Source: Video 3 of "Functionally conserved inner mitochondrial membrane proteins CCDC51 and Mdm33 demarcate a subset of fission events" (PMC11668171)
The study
The authors ask whether CCDC51, a human inner mitochondrial membrane protein, and the yeast protein Mdm33 have a role in mitochondrial shape and dynamics. They deplete or overexpress CCDC51 in cultured human cells and image mitochondria by fluorescence microscopy.

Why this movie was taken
It is one of three example movies of mitochondria in living CCDC51 CRISPRi cells, U2OS (human osteosarcoma) cells in which CCDC51 is stably repressed. The cell was transiently transfected with two markers: mCherry-OMP25, labelling the outer mitochondrial membrane (magenta), and mito-HaloTag labelled with the dye JF646, labelling the mitochondrial matrix (green). Where both signals overlap, the colours mix towards white. It is a single panel showing a small cropped region, imaged live at 37°C in a single confocal plane, so parts moving out of focus can disappear. The printed clock runs from 0 to 118 s over 61 frames, about 2 s apart. Scale bar 3 µm. No control cell is shown.

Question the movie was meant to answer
How do the shape, connections and arrangement of the outer membrane and matrix signals of mitochondria behave over about two minutes in a cell depleted of CCDC51?

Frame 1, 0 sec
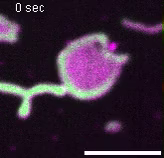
Mitochondria have an outer membrane, here marked by the tail-anchored protein mCherry-OMP25, around a folded inner membrane that encloses the matrix, marked by mito-HaloTag. In most cultured cells they form thin tubules that fuse, divide and slide along the cytoskeleton, and the matrix normally fills each tubule inside a closely fitting outer membrane. CCDC51 sits in the inner membrane; yeast lacking Mdm33 form ring-like and hollow mitochondria (PMC4680886). The movie asks how mitochondria behave when CCDC51 is repressed.

At time zero, two forms lie side by side. A branched tubule has the usual layout, with matrix filling its core, OMP25 along both edges and a short side branch. It meets a disc-like body about 2.5 µm across, whose matrix is thickest in a peripheral band and falls to about two-fifths of that level inside, while OMP25 is even from edge to edge. A sphere or deep cup cut by one plane should show a bright OMP25 outline, so this is probably a flat sheet: two outer membranes seen face-on, with a thin matrix layer between them and a fatter rim. One optical plane cannot prove it. Near a notch in the rim, a small gap is low in both markers, perhaps a perforation, and an OMP25-rich, matrix-free spot lies just outside. The rim touches the tubule at a pinched junction, but whether their matrices are continuous is unclear. A similar body lies at the field's edge.

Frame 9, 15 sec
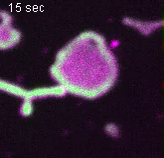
The disc-like body changes outline without losing its internal arrangement, as pulls come and go around its edge. Its pointed horn is gone by 7 s while the notch opens into a shallow dent. At 3 s an OMP25-tipped nub juts from the opposite shoulder and is gone by 5 s. After a nearly round contour at 7 to 9 s, that shoulder dents at 11 s, and by 15 s new corners stand out at the flank and apex. The rim is evidently soft, and local pulling, perhaps by motors on the cytoskeleton, probably draws out each corner and releases it. The OMP25-rich spot stays near its place as the notch flattens, so it no longer sits in a pocket.

OMP25 keeps filling the interior and follows the changing contour, which favours membrane belonging to this mitochondrion over an unrelated structure behind it. The tubule stays attached, but its matrix ends bluntly at an OMP25-rich boundary, with no sign of the matrices merging.

The neighbouring body extends and retracts a protrusion, rounds into a matrix-rich ring around OMP25, then shows an adjoining loop with a dark centre, probably cytosol. This loop may have moved into view.

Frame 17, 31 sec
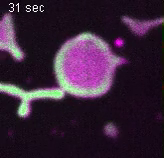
The disc-like body is again being pulled at one point while the rest of its rim relaxes. The flank corner persists to 17 s and is smoothed out by 21 s, when a nub appears on the opposite side. The nub shrinks at 25 s, then shoots out into a thin spike by 29 s. A motor or a growing microtubule end probably draws it out. Matrix reaches the spike's tip at 29 s; at 31 s the spike is about as long, but its last 0.2 µm shows OMP25 alone. The inner compartment therefore enters the spike with the outer membrane, and the bare tip is either a brief withdrawal of matrix or movement between the two channel exposures. The OMP25 interior and matrix rim persist as the outline rounds, so the arrangement does not depend on the corners.

The tubule's end buckles away at 25 s and is back beside the rim by 29 s. It therefore looks more like a separate mitochondrion in loose contact than a part of the disc, unless a thin tether is unresolved.

The neighbouring body extends, shortens and re-extends a matrix-filled finger, while its dark-centred loop narrows and disappears from the plane.

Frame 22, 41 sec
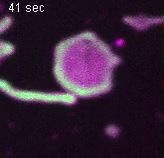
The tubule remodels and slides past the disc-like body instead of joining it. Between 35 and 37 s its side branch vanishes as its tip jumps about 0.6 µm along the rim, and by 41 s the tubule has straightened. The jump is close to the branch's own length and no fragment is left in the plane, so the branch was probably drawn into the main shaft and lengthened it, although sliding of the whole tubule with the branch tilting out of focus could look the same. The sliding tip and the matrix-free line beside it strengthen the reading of separate mitochondria in contact.

The disc's spike lengthens to about 0.8 µm at 33 s, with matrix along its shaft and only OMP25 at its tip, then collapses to a nub by 35 s. This fits a pull that let go and elastic recoil, and no piece visibly pinches off. The rim then turns angular again, but the OMP25 interior persists.

The neighbouring body draws in its finger, then indents and shows two lobes by 41 s. They may still connect beyond the field, so this is not evidence of fission.

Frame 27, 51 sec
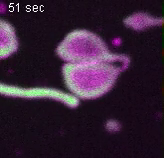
The disc-like body is cut almost in two from one side, the largest change so far. A matrix spot appears just outside its shoulder at 45 s, becomes a knob tipped by OMP25 at 47 s, and is gone by 49 s, leaving the flank below slightly concave. The switch in which marker lies outermost fits a short delay between exposures, OMP25 first. At 49 s a cleft about 1.4 µm deep, dark with cytosol at its inner end, runs from that flank to near the spike. Matrix lines both lips but is not enriched at the inner end, which borders the OMP25-filled interior. By 51 s the lips are pressed together and two lobes face each other, each with a matrix rim around an OMP25 interior. A flat sheet whose edge retracts inward and forms a new rim would look like this. A cytoskeletal element or constricting machinery may drive it. The remaining bridge is the far rim, drawn out with the spike into a thin handle containing weaker matrix, so the lobes are not yet separate.

The neighbour's two lobes rejoin as one rimmed body by 45 s, so such lobing can reverse. The sheet-like mitochondrion above bulges around an OMP25-rich centre, while the tubule only bends and stays in contact.

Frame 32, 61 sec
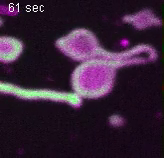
The two lobes are still joined by the thin handle, which draws out into a long hairpin, so the cleft has not yet completed a division. One strand runs into each lobe around a narrow cytosol-dark slot. The hairpin's tip advances about 1 µm between 51 and 55 s, roughly 0.25 µm/s, then nearly stalls, as if a motor-driven pull met rising membrane tension. Matrix signal follows OMP25 along both strands and around the bend, at a little over half its level nearer the lobes. The tether therefore still carries both markers and is probably a tube of the disc's own rim, although matrix at the bend could be too thin to be a working connection.

As the handle extends, the lobes together lose about a tenth of their outline area by 57 s and then hold steady, and the lower one loses its matrix-rich corner and rounds up, so membrane is probably being drawn from them into the tether.

The neighbouring body briefly forms a matrix-filled point at 55 s, then rounds into a rim around OMP25. The tubule kinks sharply at the field's edge at 53 s and straightens by 55 s; its tip still abuts the lower lobe without visible fusion.

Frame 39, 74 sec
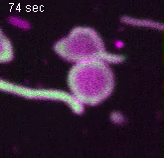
The tether between the two lobes gives way, probably completing division. By 63 s the hairpin has opened into two free arms. The lower arm has already drawn back to an OMP25-rich stub of about 0.7 µm, which shrinks to a corner on the lower lobe by 66 s and is gone by 70 s. The upper arm stays with the upper lobe as a matrix-containing tail and withdraws by about 1 µm through 74 s. The lobes regain outline area as the arms shorten, from about 4.4 to 5.2 µm² together, as expected if tension is released and arm membrane returns. The cause could be fission machinery or mechanical rupture; in other cells, pulling force draws out tubules that are then cut with the help of DRP1 and endoplasmic reticulum (PMC10998583). The lobes still touch, so a connection outside the plane remains possible.

At 63 s the upper lobe's corner briefly becomes a necked knob and a matrix-rich nub shows on the lower lobe beside the junction; both fold back by 65 to 66 s. At 74 s matrix signal lies just beyond the tail's OMP25, probably motion between channel exposures.

The sheet-like mitochondrion thins to a tubule-like profile, by reshaping or by turning edge-on, and a matrix-free OMP25 rod about 0.9 µm long moves into view. The long tubule slides along the lower lobe without visible fusion.

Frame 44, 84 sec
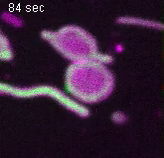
The upper lobe's tail is caught by a new pull, so its withdrawal is not simply elastic recoil after the tether broke. Its tip shoots out about 1.2 µm between 74 and 76 s, at least 0.6 µm/s, then falls back in steps to a stub by 84 s. A motor that engages and lets go would explain fast extension followed by withdrawal under membrane tension; in other mammalian cells the kinesin KIF5B rapidly extends such thin mitochondrial tubules along microtubules (PMC7478960). The matrix seen ahead of OMP25 at 74 s was probably the start of this extension.

As the tail withdraws, the lobe's opposite corner narrows into a matrix-containing, necked knob by 84 s, and the lobe stretches into an oval along that direction, probably under a second pull. Both lobes keep their matrix rims and OMP25 interiors. They have not moved apart and still meet at an OMP25-rich junction, so full separation remains unproven.

The tubule's hooked end straightens and advances beneath the lower lobe, then its shaft buckles, as if pushed from behind. Their matrices stay separate, with no visible fusion.

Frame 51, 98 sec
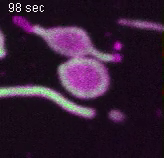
The two lobes are still being pulled from several points at once, and each pull is reversible. Matrix signal just outside the lower lobe's OMP25 at 84 s becomes a spike about 0.8 µm long by 86 s, now with OMP25 beyond the matrix, and is gone by 88 s. Matrix seeming to lead during extension and OMP25 during withdrawal fits a short delay between channel exposures, not a real difference between the membranes.

The upper lobe's knob draws out into a tapered horn about 0.75 µm long by 94 s, while its opposite tail lengthens to 92 s, shortens by 94 to 96 s and re-extends by 98 s. Opposing motors could explain this. At 98 s the matrix-free OMP25 rod shifts to meet the horn; it may be a separate organelle or a matrix-free mitochondrial fragment, and contact does not show fusion. An OMP25-only cap at the tail's tip is probably the same exposure delay, caught as the tail moved, though a second spot touching it could look alike.

Both OMP25 interiors persist, and the lobes still touch. The tubule slides onward, and a cytosolic gap opens beneath the lower lobe, supporting loose contact.

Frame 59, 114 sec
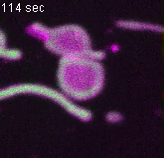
The upper lobe loses one of its two pulls. Its tail stays extended to 112 s and then falls back to a stub by 114 s, probably as a motor lets go and tension draws the membrane in. Its horn stays drawn out throughout, easing from about 0.6 to 0.5 µm by 108 to 112 s and lengthening again to about 0.7 µm at 114 s, so that pull persists as the rest of the lobe rounds up. The matrix-free OMP25 rod ends up alongside the horn. Its own OMP25 is weaker than the lobe's, and it looks bright only where the two overlap; it shows no matrix and no mixing, which favours a separate organelle. The tail has no OMP25 cap from 100 s, as expected if the cap was its own tip caught during withdrawal.

The lower lobe turns angular toward the junction at 106 to 108 s, with matrix gathered in one shoulder, then rounds again. Both OMP25 interiors persist, and the lobes remain pressed together at an OMP25-rich junction, so separation stays unproven.

The tubule kinks sharply at 112 s, drawing its tip back, with an OMP25-rich nub at the bend suggesting a brief sideways tug, and straightens by 114 s, again touching the lower lobe. The neighbouring body extends another matrix-filled finger.

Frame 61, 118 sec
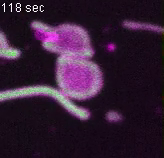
The matrix-free OMP25 rod now moves independently of the upper lobe. It slides back along the horn, swings in its angle by 116 s, and by 118 s its inner end crosses the lobe's rim while the horn stays extended. The matrix rim looks interrupted there, with a matrix-containing shoulder beside the rod. The rod may be pressing into the wall or lying partly over it. Its brightest part is where it meets the lobe, which fits overlapping membranes. Its OMP25 has not visibly spread into the interior, so fusion is unproven.

The upper lobe's tail stub persists to 116 s, then collapses into a matrix-rich corner by 118 s, completing its withdrawal. The tubule's arch flattens and its bend sharpens against the lower lobe, without visible fusion.

The movie ends with both lobes still touching and their separation unresolved. Throughout these two minutes, the peripheral matrix and OMP25 interior survived pulling and probable division, so this layout is stable; without a control, the movie alone cannot attribute it to CCDC51 loss.

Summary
Mitochondria keep their shape through a balance between membrane tension, inner-membrane architecture, and pulling and division forces. In this cell, ordinary tubules with matrix-filled cores lie beside disc-like bodies in which matrix is thick in a peripheral rim and thin inside, while OMP25 is even across the face, probably flat sheets with a tubular rim. From 0 to 47 s the main disc stayed whole while corners and spikes were drawn out and released, probably by cytoskeletal motors. At 49 s a cleft cut in from one side, and by 51 s there were two lobes, each with a matrix rim and an OMP25 interior. The far rim still joined them as a thin, matrix-containing tether, which was pulled into a hairpin by 55 s and opened at 63 s; its arms then withdrew and the lobes regained area. From 74 to 118 s the upper lobe repeatedly extended and retracted projections, but the lobes stayed pressed together. The tubule lost its side branch by 37 s, then slid and buckled along the lower lobe without visible matrix merging.

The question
The movie answers this partly. It clearly shows two coexisting arrangements: matrix-filled tubules, and discs with a matrix rim around an OMP25-filled face (0, 41 s). The second arrangement survives strong deformation and is kept by both lobes (61, 98, 118 s). Connections are less certain. The tether's opening at 63 s suggests division, but the lobes still touch at 118 s, and one plane cannot exclude a link. The tubule's sliding (41, 98 s) favours contact over fusion. Here the discs are already present at the start, so their origin is not seen; in the two companion movies of CCDC51-repressed cells, a tubule end reshapes into a similar rimmed body within about 20 s. The movie cannot show how common they are, or whether CCDC51 loss causes them, because one region and no control are shown.

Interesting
1. The disc face is probably two outer membranes with a thin matrix layer between them: OMP25 is as strong in the middle as at the edge, whereas the tubule shows two OMP25 edges. Moderate to high confidence. The sheet-like mitochondrion seen as a thin line at 98 s could be a disc edge-on or a true tubule. Fast volumetric imaging or correlative electron tomography would settle the shape.

2. Division may proceed by a cleft through the sheet that leaves a rim-derived tether to break last. Low to moderate confidence. In other cells, tensile force draws out and severs mitochondrial tubules with DRP1 and MFF (PMC10998583), and the recoil here shows the tether was under tension. Imaging DRP1, with an inner-membrane marker and photoactivated matrix to test continuity, and repeating after DRP1 depletion or microtubule disruption, would separate fission machinery from mechanical rupture.

3. OMP25-positive, matrix-free spots and a rod lie near the bodies, and the rod overlaps the upper lobe by 118 s without mixing. They could be matrix-free fragments of the outer membrane, as pulled tubules can release in other cells (PMC10998583), or other organelles receiving overexpressed OMP25, such as peroxisomes. Low confidence; peroxisomal, lysosomal and endogenous TOM20 markers would identify them, and control cells would test dependence on CCDC51.

